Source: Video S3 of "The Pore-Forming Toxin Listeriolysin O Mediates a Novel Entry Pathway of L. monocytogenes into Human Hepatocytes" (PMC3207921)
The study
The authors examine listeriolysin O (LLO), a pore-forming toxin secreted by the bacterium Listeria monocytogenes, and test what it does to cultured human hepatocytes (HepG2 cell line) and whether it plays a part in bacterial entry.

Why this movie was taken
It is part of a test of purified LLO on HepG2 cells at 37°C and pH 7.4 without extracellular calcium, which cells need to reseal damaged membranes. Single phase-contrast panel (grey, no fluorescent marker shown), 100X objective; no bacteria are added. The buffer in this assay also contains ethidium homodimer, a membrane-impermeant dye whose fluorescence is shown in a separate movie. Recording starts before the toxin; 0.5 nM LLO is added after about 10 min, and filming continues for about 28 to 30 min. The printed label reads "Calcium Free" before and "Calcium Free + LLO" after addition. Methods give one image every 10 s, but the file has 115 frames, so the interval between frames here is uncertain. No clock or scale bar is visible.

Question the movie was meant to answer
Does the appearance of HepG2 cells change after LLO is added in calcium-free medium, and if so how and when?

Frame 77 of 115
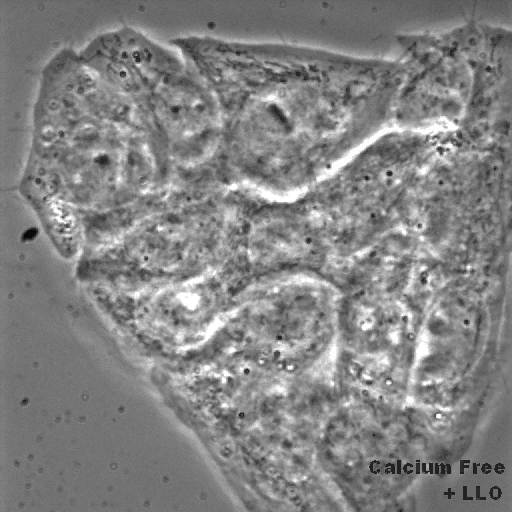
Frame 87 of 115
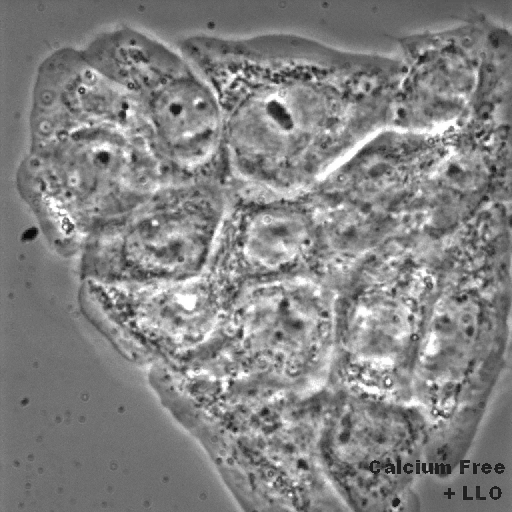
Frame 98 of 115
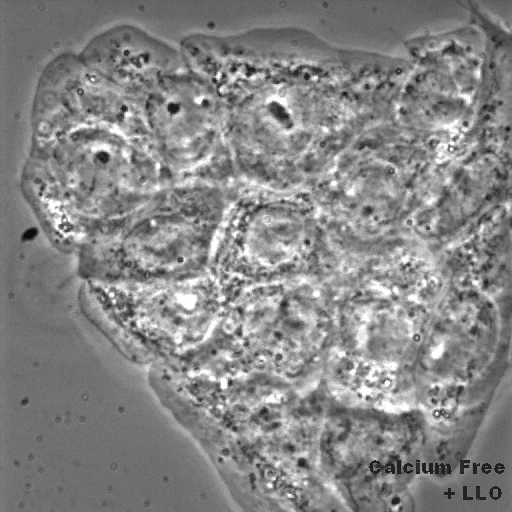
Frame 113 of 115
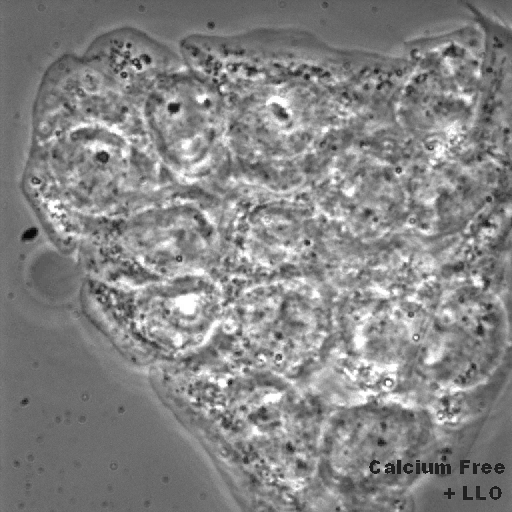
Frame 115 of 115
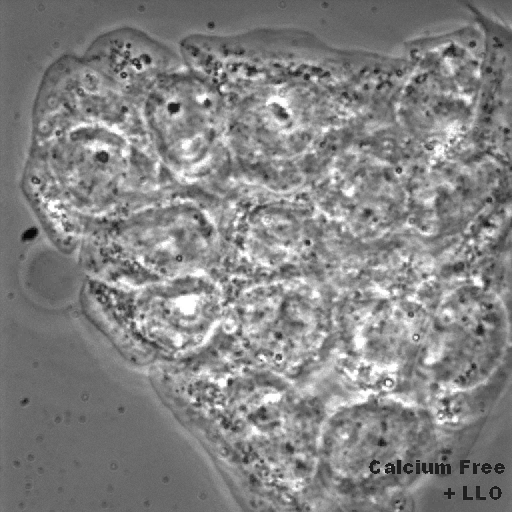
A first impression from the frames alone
A late-responding cell looks dense and its border gapes before it abruptly pales and swells. Frames show: while neighbours turn pale and lose their clefts (about 82-101), this cell stays or becomes relatively darker, and a new bright cleft opens along its right border. Between about 103 and 108 the cleft vanishes, the cytoplasm pales and the nucleus becomes outlined. Inference: the response may be biphasic, with shrinkage or contraction first (KCl and water loss through a few pores or volume-regulatory channels, or actomyosin contraction) and colloid-osmotic swelling later. Simple delay predicts no darkening and no gap opening. Passive deformation by swelling neighbours is an alternative. The background predicts damage without repair, not an opposite-sign phase in one cell beside the first cell to stain.

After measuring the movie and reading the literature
Late cell looks darker because neighbours pale first
One liver cell that responds late to a pore-forming toxin seems to darken and pull away before swelling, but its own interior brightness shows no measurable drop: the cells around it turn pale first, its edge shifts slightly, and it later pales as they did.

What cannot be tested comes first: this is one cell in one movie, phase contrast gives no height or dry mass, and no inhibitor was used. Volume and mechanism are open.

When listeriolysin O perforates hepatocytes that cannot reseal, the cells pale, swell and lose the bright clefts between them, one after another. The first reader picked a late cell that seemed to condense and pull away before swelling, a possible shrink-then-swell response.

The sequence is visible. A bright band appears along its right border from about frame 84, peaks at 90-96 and fades after 103 as the cell pales. It rises smoothly between refocus steps at 79 and 93, so focus is not the cause.

The darkening is relative. The cell's interior goes from 1.198 at frame 79 to 1.225 at 99, then to 1.34 at 109, while its central neighbour pales from 1.24 to 1.38 by 92. A dense cell beside a pale one gains a bright halo (established optics), which would go once it too pales. The border does not return as the band fades, so the 'cleft' dims rather than closes.

Some movement is likely real. The late cell's right half moves 4.2 px and the neighbour's strip 2.5 px in the same direction, at three window sizes; untreated cells move up to about 3 px (90th percentile). Outlined area falls 7% with an error of at least 4%. The neighbour is not retracting, but crowding, mild contraction or lost overlap could each account for this.

Counts: of 8 cells boxed, the two that pale latest show no interior fall above 0.02 at 79-115. Against me, the bottom cell dips 0.073 before paling, seemingly from rounding and a shifting bright band, and one cell in Video S5 dips about 0.06. Both lie within untreated variation (median 0.054, 95th percentile 0.108). The same variation means a darkening of a few per cent cannot be excluded.

The paired ethidium movie supports delay: this cell stains less than the central cell at frames 108 and 115, though haze interferes. Paling before selective staining fits swelling ahead of dye entry, known in pyroptosis.

The paper reports swelling, lysis and ethidium entry. Figure 5C prints this field with the dark cell, without comment; Figure S6 plots only averages. Shrink-then-swell is described for toxins on red cells and retraction for pneumolysin on astrocytes. I judge this an ordinary delayed response with optical contrast; a genuine shrinkage phase is about 10% likely.

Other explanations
1. True early shrinkage by salt and water loss. For: border retreat, area -7% +/- 4%, darker edge strips, small dips before paling in one other S3 cell and one S5 cell. Against: no measurable interior darkening in the named cell; left tip pales; dips lie within the no-toxin range; the Ca-activated K+ channel route described in red cells needs calcium entry, absent here. A few per cent of shrinkage is below detection. About 0.10.
2. Actomyosin contraction or retraction, or contacts loosened without calcium. For: edge moves inward; calcium-dependent adhesion (established); pneumolysin causes actin-dependent astrocyte retraction (PMC3210454). Against: in the same medium without toxin (S1) no such opening was seen in viewed frames. Untested here. About 0.12, and may add to the main explanation.
3. Focus artefact. For: refocus steps at 44, 55, 79, 93. Against: band rises smoothly at 80-92. About 0.03 as sole cause.
4. Retraction of the central cell. Against: its strip moves toward the late cell at all three window sizes. Below 0.03.

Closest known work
NEAREST OPENED: PMC3210454 (passages): sublytic pneumolysin, a related toxin, makes non-permeabilised astrocytes retract, actin-dependent. Same: edge retraction of unstained nucleated cells. Differs: astrocytes, other toxin, a persistent non-lytic population. What would be left as new is only a possible small retraction in one hepatocyte before swelling, which I do not claim.
PMC7339222 (passages): epsilon toxin shrinks human red cells before swelling and lysis; its introduction lists listeriolysin with toxins causing red-cell lysis through shrinkage. Same idea; different cell, calcium-linked.
PMC3705273 (passages): HlyA red-cell shrinkage before swelling through calcium entry, KCa3.1 and TMEM16A; that route is unlikely in calcium-free medium.
PMC6294780 (passages): macrophages in pyroptosis swell minutes before Sytox Green entry; same order as swelling ahead of a DNA dye, other pore.
Not opened, search openings only: PMC6203718 (calcium-free conditions raise LLO lysis 2.5-fold); PMC8778525 (HlyA-induced red-cell swelling).

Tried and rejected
Fixed edge ROIs suggested darkening, but the border sweeps through them; an interior mask showed none. Rim tracking failed at y=250 and was noisy at y=215, where it moved only about 228 to 225 over fr 79-88; gradient edge finding was unreliable. Flow after 103 is distorted by a bleb at the free edge. Local texture rises alike in late (0.25 to 0.31) and central (0.26 to 0.30) cells. An apparent 0.038 fall in the lower-right cell came from a box overlapping the printed label; without it, 0.015. Its rim and rounding were judged by eye only, and its interior already rises at 88-97, so my earlier reading of it as a close repeat is withdrawn. My earlier likening of S5's rim to this band is also withdrawn. Two searches for such toxins shrinking nucleated cells found none in the openings returned.

